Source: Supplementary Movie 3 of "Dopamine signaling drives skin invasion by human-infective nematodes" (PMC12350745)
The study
The authors place single infective third-stage larvae (iL3s) of parasitic nematodes on pieces of mammalian skin, film and score their behaviour, and test what dopamine signalling does in it. The main species is the human parasite Strongyloides stercoralis; others are used for comparison.

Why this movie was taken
It is part of the basic description of behaviour on skin, here for the rat parasite Strongyloides ratti on skin of its own host. The larva expresses the red fluorescent protein mScarlet-I from the Sst-act-2 promoter, which labels the whole body; it appears white to grey on black. The skin itself is not labelled. The authors take dimming and blurring of the nose as a sign that it is inside the skin. Single panel, time-lapse at 2 frames/s, played at 8 frames/s; no clock or scale bar is visible in the two frames checked. White text added by the authors names scored behaviours. In these assays the field of view was moved by hand if the worm left it, so sudden jumps may not be worm movement. A second fluorescent object at upper right in the first frame is not explained.

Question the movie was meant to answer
What does an S. ratti infective larva do after being placed on rat skin, and how do its position, posture and visibility change over time?

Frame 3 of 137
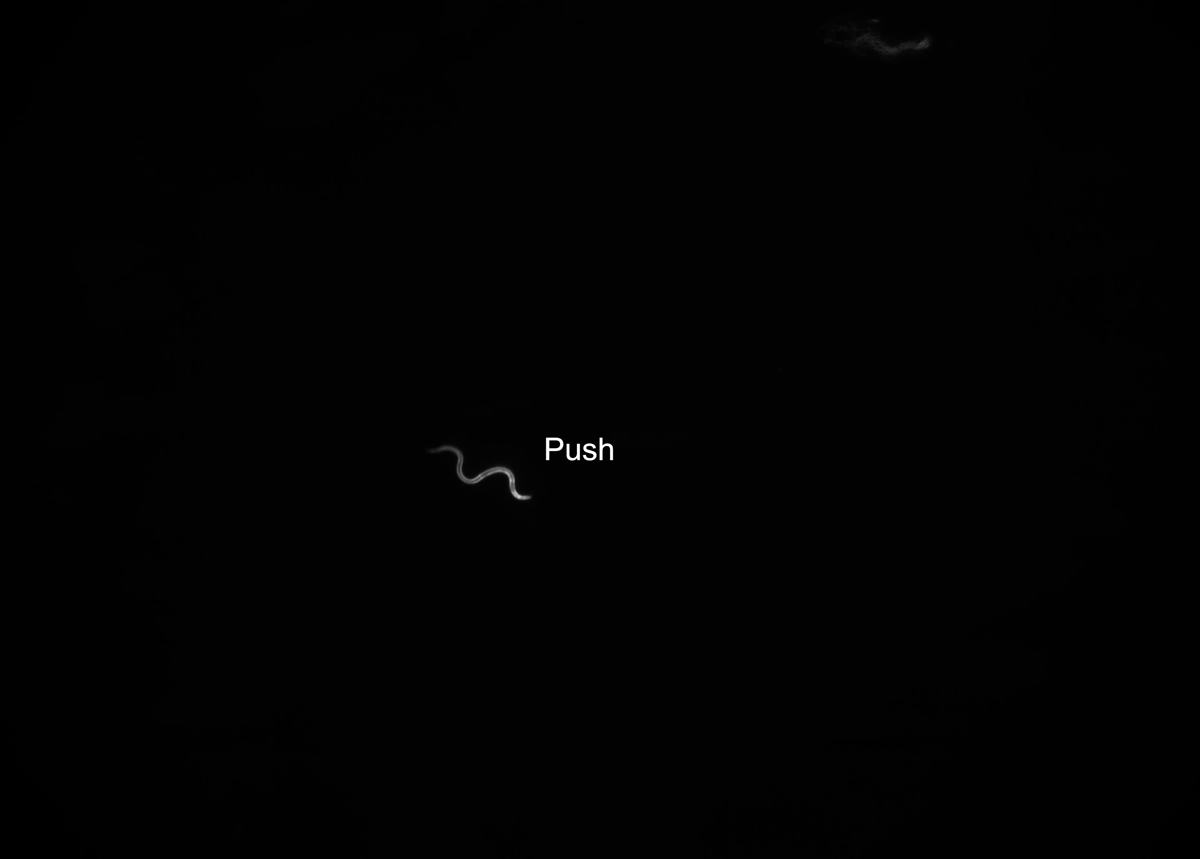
A single Strongyloides ratti infective larva, the non-feeding stage that must find and enter a host, is on the skin of its natural host, the rat. In nematodes generally, muscle strips along the back and belly contract alternately against a pressurised body and flexible cuticle. The resulting bends drive crawling and can also press the nose into a surface. In *C. elegans*, touch-dependent dopamine signalling lets the worm sense the physical pattern of its surroundings (PMC5370180); the study asks whether dopamine signalling similarly shapes skin behaviour in parasites. This movie supplies the baseline: how the larva divides its time between crawling and attempts to enter.

About half a second in, the authors score a push, probably the nose pressing on the skin without breaking through. The larva holds roughly two smooth waves along its body, a posture suited to crawling or bracing, though one frame cannot show force or direction. mScarlet-I is brighter along the body's edges than its core, as expected of a promoter active in body-wall muscle (PMC12495621). The brighter, blunter end nearest the label is probably the head; it remains sharp, so nothing suggests entry there. The opposite end is thin and dim, as expected of a tapering tail, but if it were the head, dimming could mean burial. Later movement should settle this.

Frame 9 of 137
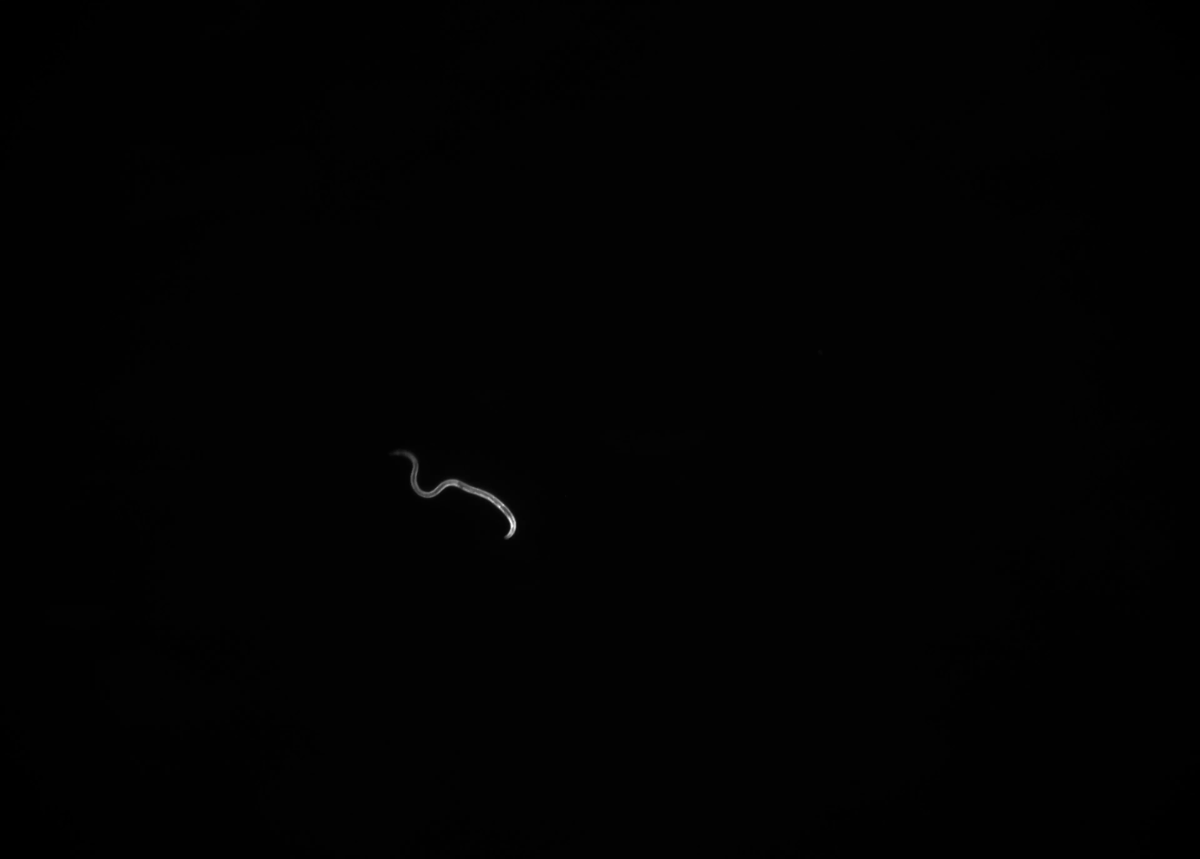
The larva ends the scored push and redirects its front end without crawling away. Over about 2.5 seconds its brighter end swings from pointing outward to hooking back on itself, and the bends in the front half open into one long, shallow arc. The rear waves keep nearly the same shape. The magnification rises by about a quarter, so the larva's apparent growth and outward shift are not real: once scaled, the dim end shifts by less than about a tenth of a body length relative to a speck that is probably on the skin.

Turning the nose while the rear stays nearly still probably lets the larva probe new spots, with muscle in the front half shifting contraction to one side as the rear holds its bends. Whether the rear actively braces or simply rests on the skin is unclear.

This mobility strengthens the reading of the brighter end as the head, though a buried nose would also be dim and fixed. The mobile end stays visible, so it shows no clear sign of entry.

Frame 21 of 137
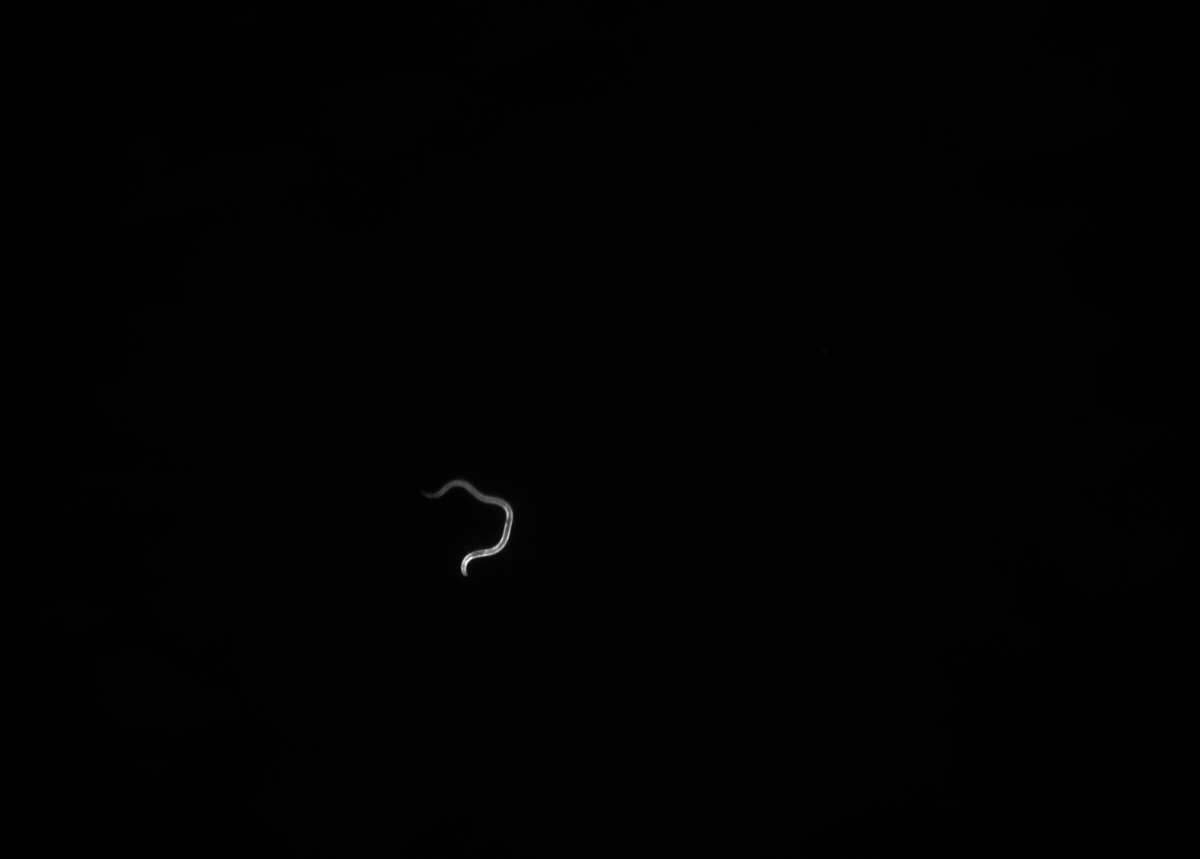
The larva has switched from probing to crawling, and the hook its front end made earlier has become a turn that the rest of the body follows. Over about five seconds the bright end advances by roughly 30% of a body length while the dim end slides a similar distance along the same curved path, reaching where the rearmost bend had been. The speck barely moves, so this is real travel. The crawl is not quite unbroken: about two seconds in, the nose pauses for roughly half a second and the authors score a second, very brief push before it swings on.

The body flows through bends that stay nearly fixed on the skin, as expected when contraction waves pass from head to tail and the body pushes sideways against the surface with little slip. New bends form at the front as the nose swings from side to side, probably steering and sampling the skin.

This settles the polarity: the leading bright end is the head, and the trailing dim end is the tail, not a buried nose. The rear half blurs while the head stays sharp, probably because it lies out of focus on uneven skin; nothing indicates entry.

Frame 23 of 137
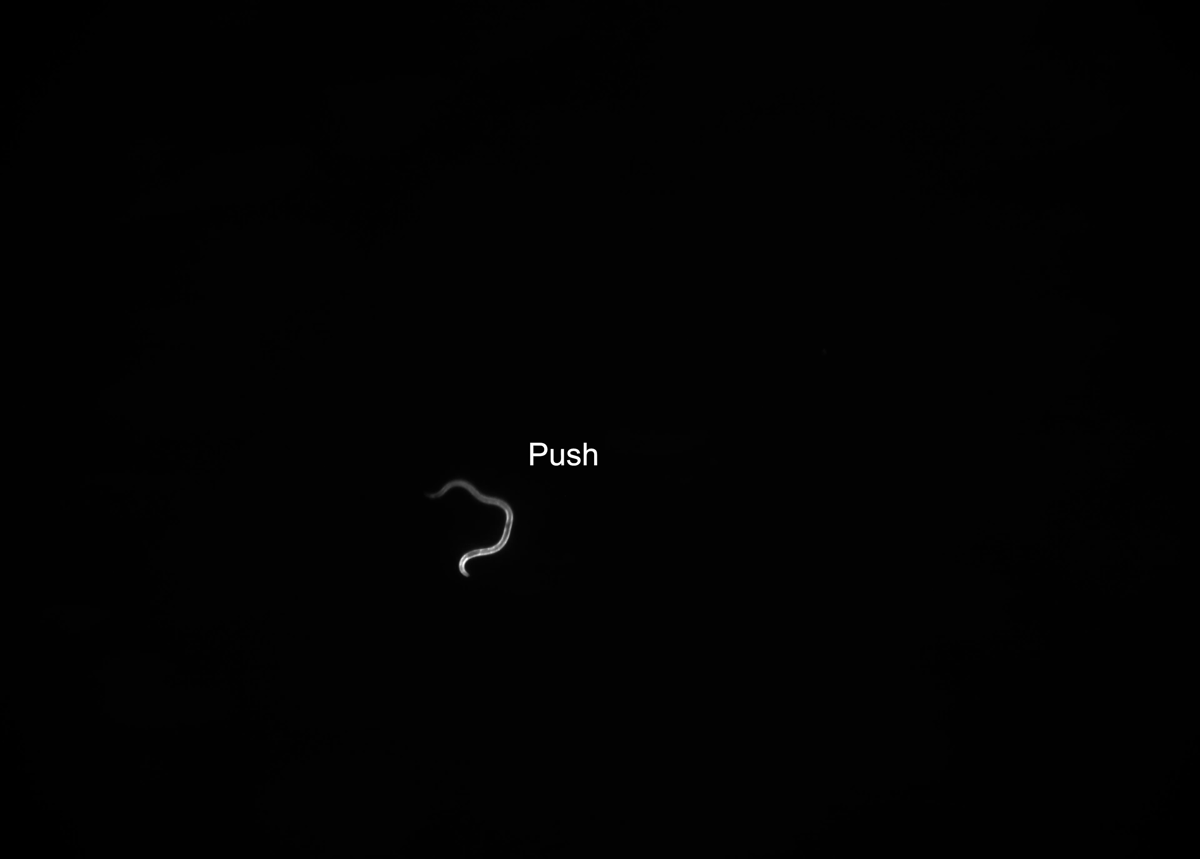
The larva has stopped advancing its head and is pressing its nose into the skin, which the authors score as a third push. In half a second the tail slides forward by about 2–3% of body length, close to the earlier crawling pace, yet the nose shifts by only about 1%, and the bend just behind it bows outward and tightens. It is the head that has stopped, not the body behind it.

Body edging forward behind a nearly stationary nose is what a push against resistance should look like: thrust that would have moved the head instead curves the neck. Muscle along the inner side of that bend is probably shortening too, so active head bending alone could also explain it. The waves farther back keep their places and may brace the thrust against the skin.

The nose tip stays visible without clear dimming, so the outer skin layer has probably held. Crawling giving way to a push again suggests the larva tests sites as it travels, though what triggered this stop cannot be seen.

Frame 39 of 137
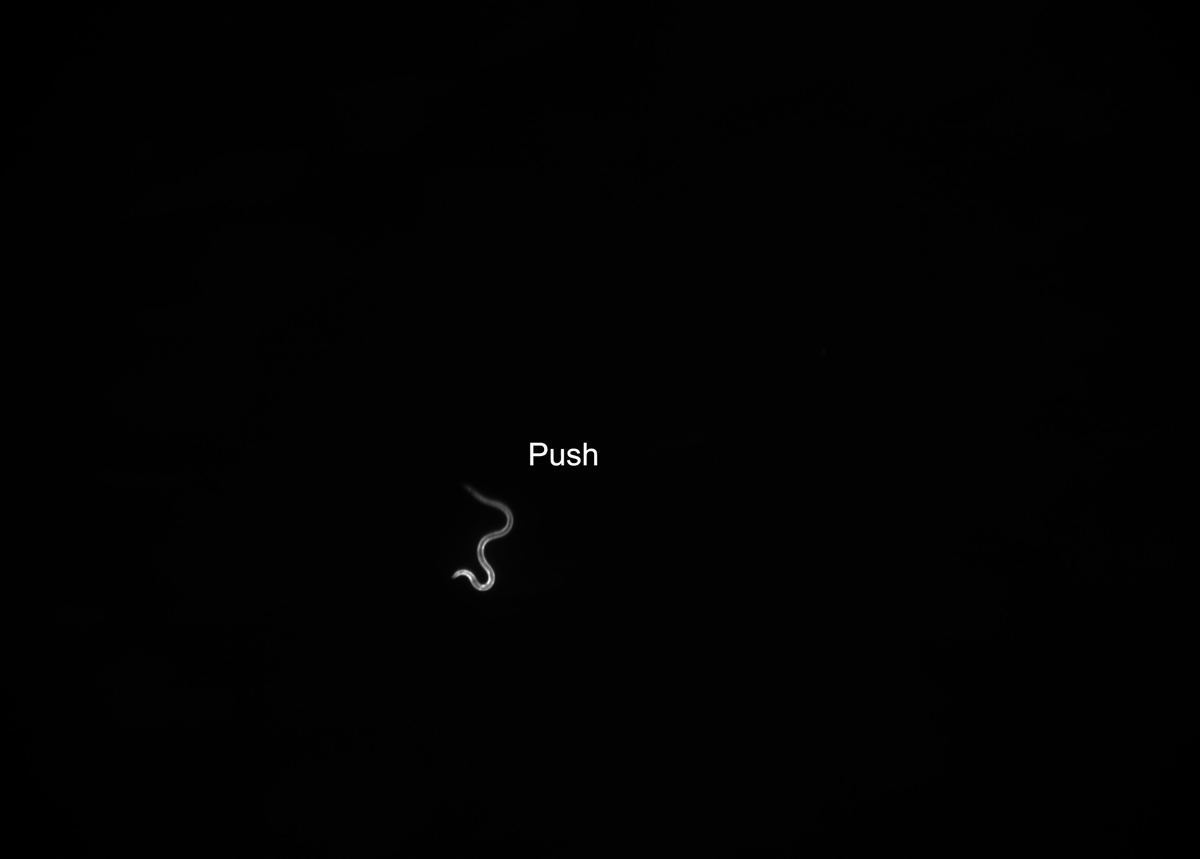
The larva keeps driving its body forward while its nose hardly advances, so the push has become sustained. Over about 6.5 seconds the tail travels roughly a fifth of a body length along the existing track, a little over half the earlier crawling pace, but the nose shifts by less than a tenth. The difference goes into the body's bends: the open arc behind the head folds into tight, deep waves. The rear bend stays nearly fixed as the body slides through it, supporting the idea that it is a foothold against the skin.

The neck bends first to one side, then to the other, and back again, while the tip stays close to one spot. Passive buckling alone would not readily explain these reversals; muscle on the two sides probably contracts alternately, working the nose against the surface. A slow crawl with slipping at the front remains possible.

The head stays bright and largely sharp, so there is still no clear evidence of entry.

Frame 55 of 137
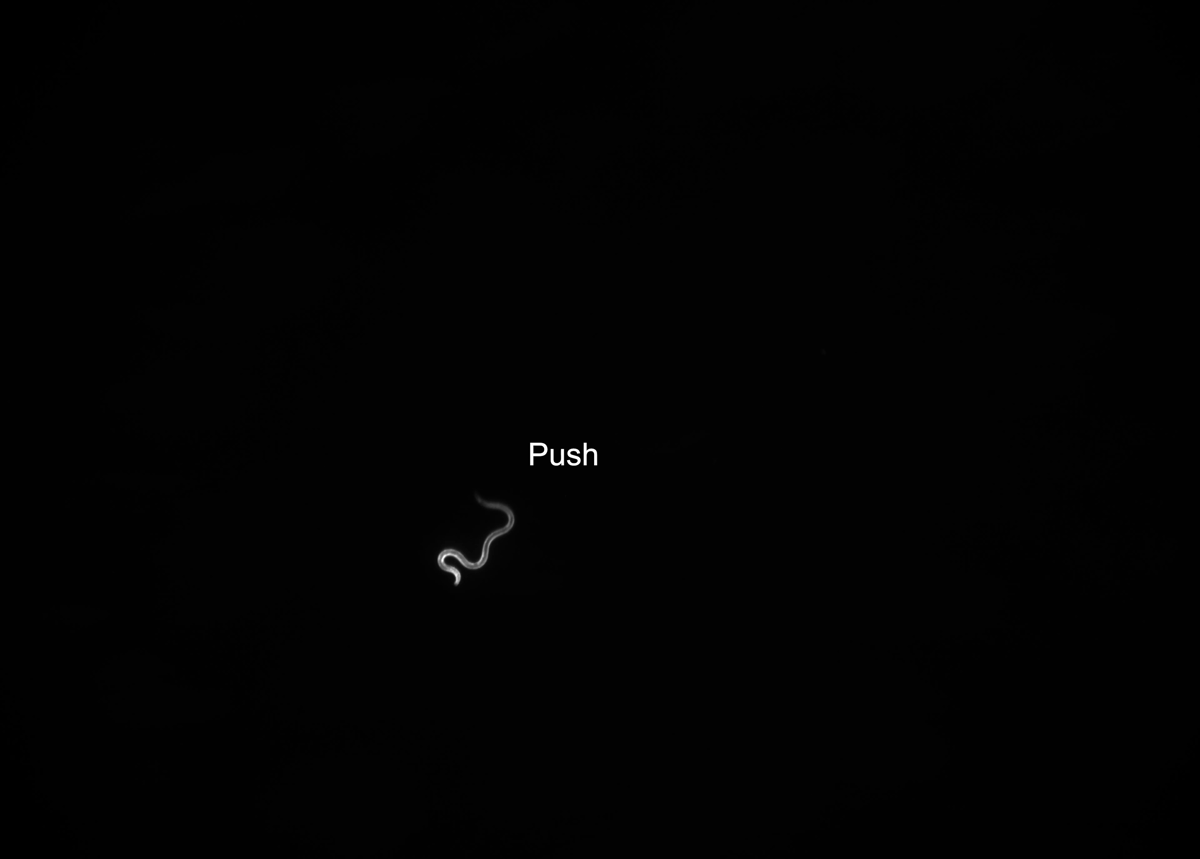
The larva keeps pressing at one spot and now pivots its body around its nose. Over about 6.5 seconds the nose stays within about 5% of a body length, while the head behind it swings from pointing outward to pointing back toward the trunk's side. The neck briefly straightens, then arches and folds into a loop that bulges past the nose. So prolonged a hold on one spot makes a slow crawl with slipping less likely; the nose is probably pressed into or caught on the skin.

The tail advances less than a tenth of a body length, under half its pace in the previous interval. The rear bend holds its place as a likely foothold, but the bend behind the neck shifts back across the skin. Thrust from behind is therefore probably going into folding and sideways slip, while neck muscle changes the nose's angle of attack.

The nose still looks bright, so the barrier has probably not been breached.

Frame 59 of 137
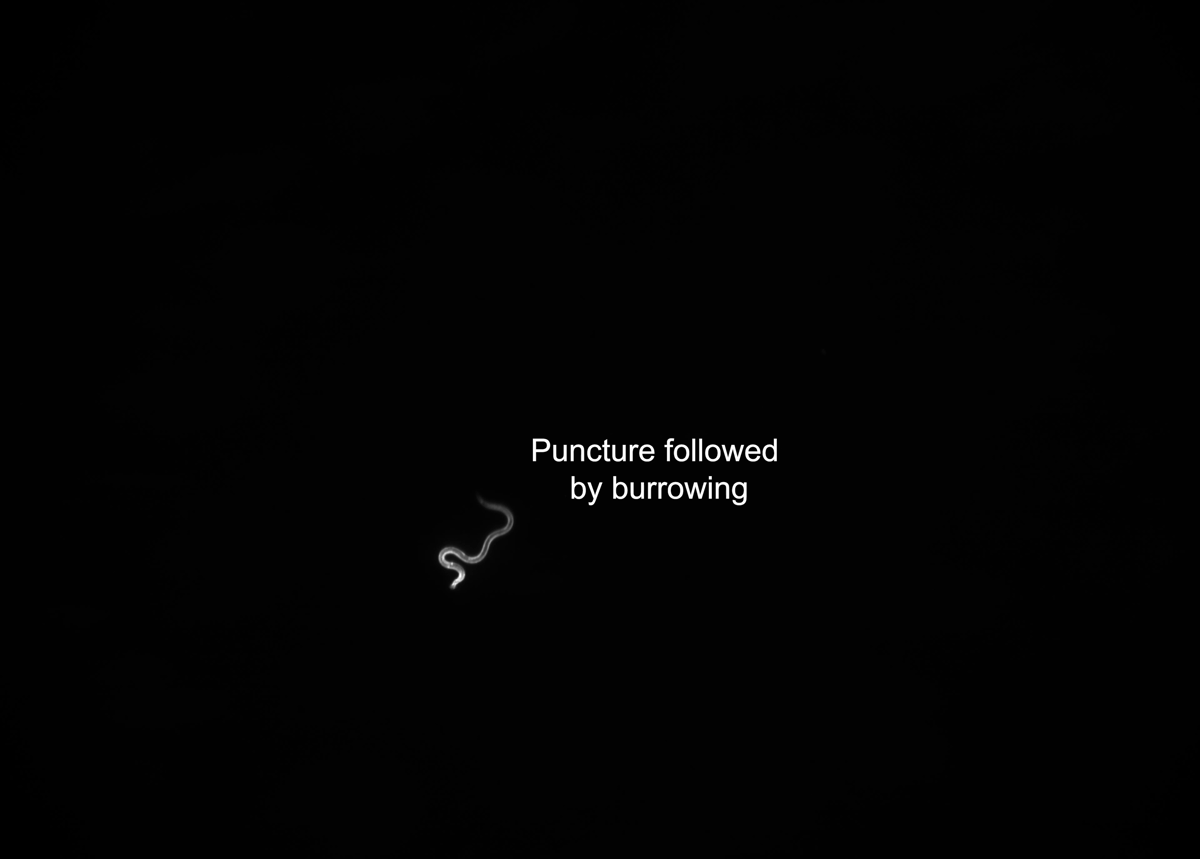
The larva's nose has now broken through the skin surface, by the authors' scoring: they call a puncture followed by burrowing, the first reported entry here. It comes at the site worked in the preceding push, so sustained pressing at changing angles probably helped the nose find or make a gap. Enzymes may assist: *S. stercoralis* larvae secrete a tissue-degrading astacin protease, and a metalloprotease inhibitor slows their entry into rat skin, though direct proof of an astacin role was still lacking in a 2023 review (PMC10676818). This movie cannot show secretion.

Over about 1.5 seconds the head bends more sharply, bulging toward the trunk while the nose turns back outward. The nose shifts only 2–3% of a body length and the tail edges forward even less. The rear bend holds, but the bend behind the neck slides sideways, so the body is probably still levering the head rather than feeding into a tunnel.

The tip looks narrower and patchier, but most of the head remains bright. Any penetration is therefore probably shallow, and burrowing itself is not yet visible.

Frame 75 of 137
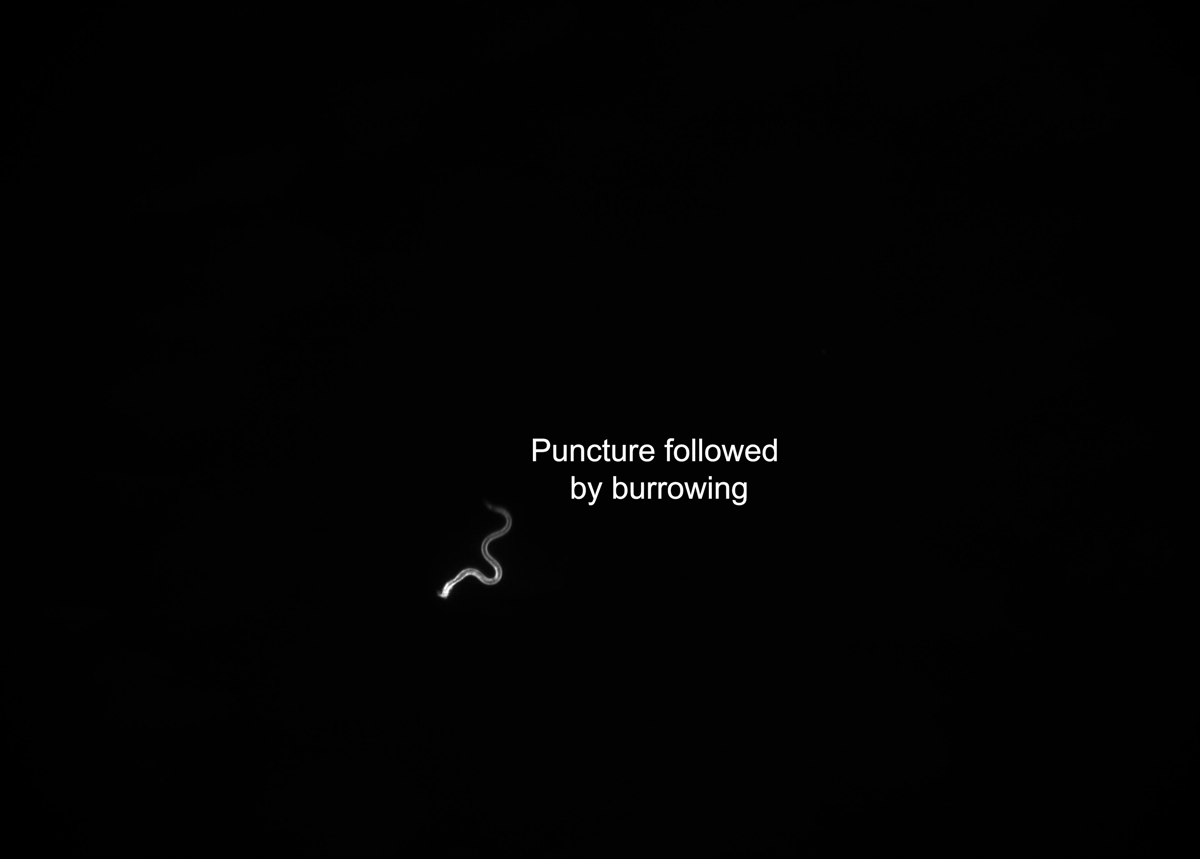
The larva now works against a nearly anchored front: bends sweep from head toward tail, as in forward crawling, but bring little advance. Over about 6.5 seconds the loop behind the neck passes from roughly a quarter to beyond the middle of the body and shifts across the skin. Yet the nose moves only about 8% of a body length outward and the tail about 7% forward, mostly early on. In the earlier crawl the body flowed through nearly fixed bends; here the bends slip.

Muscle is probably still contracting in the forward sequence, with thrust meeting resistance where the nose is lodged, though poor grip under the mid-body would look similar. The rear bend remains the one steady foothold.

The folded head straightens, lining the front of the body up behind the nose, which may deliver thrust more directly. The nose tip now fades and turns hazy as it moves past the scored puncture, while the neck just behind becomes narrow and very bright close to that spot. This fits a nose slipping under the outermost skin. Only about the front tenth has passed it, and the visible body has shortened by only about 5%, so any entry remains shallow.

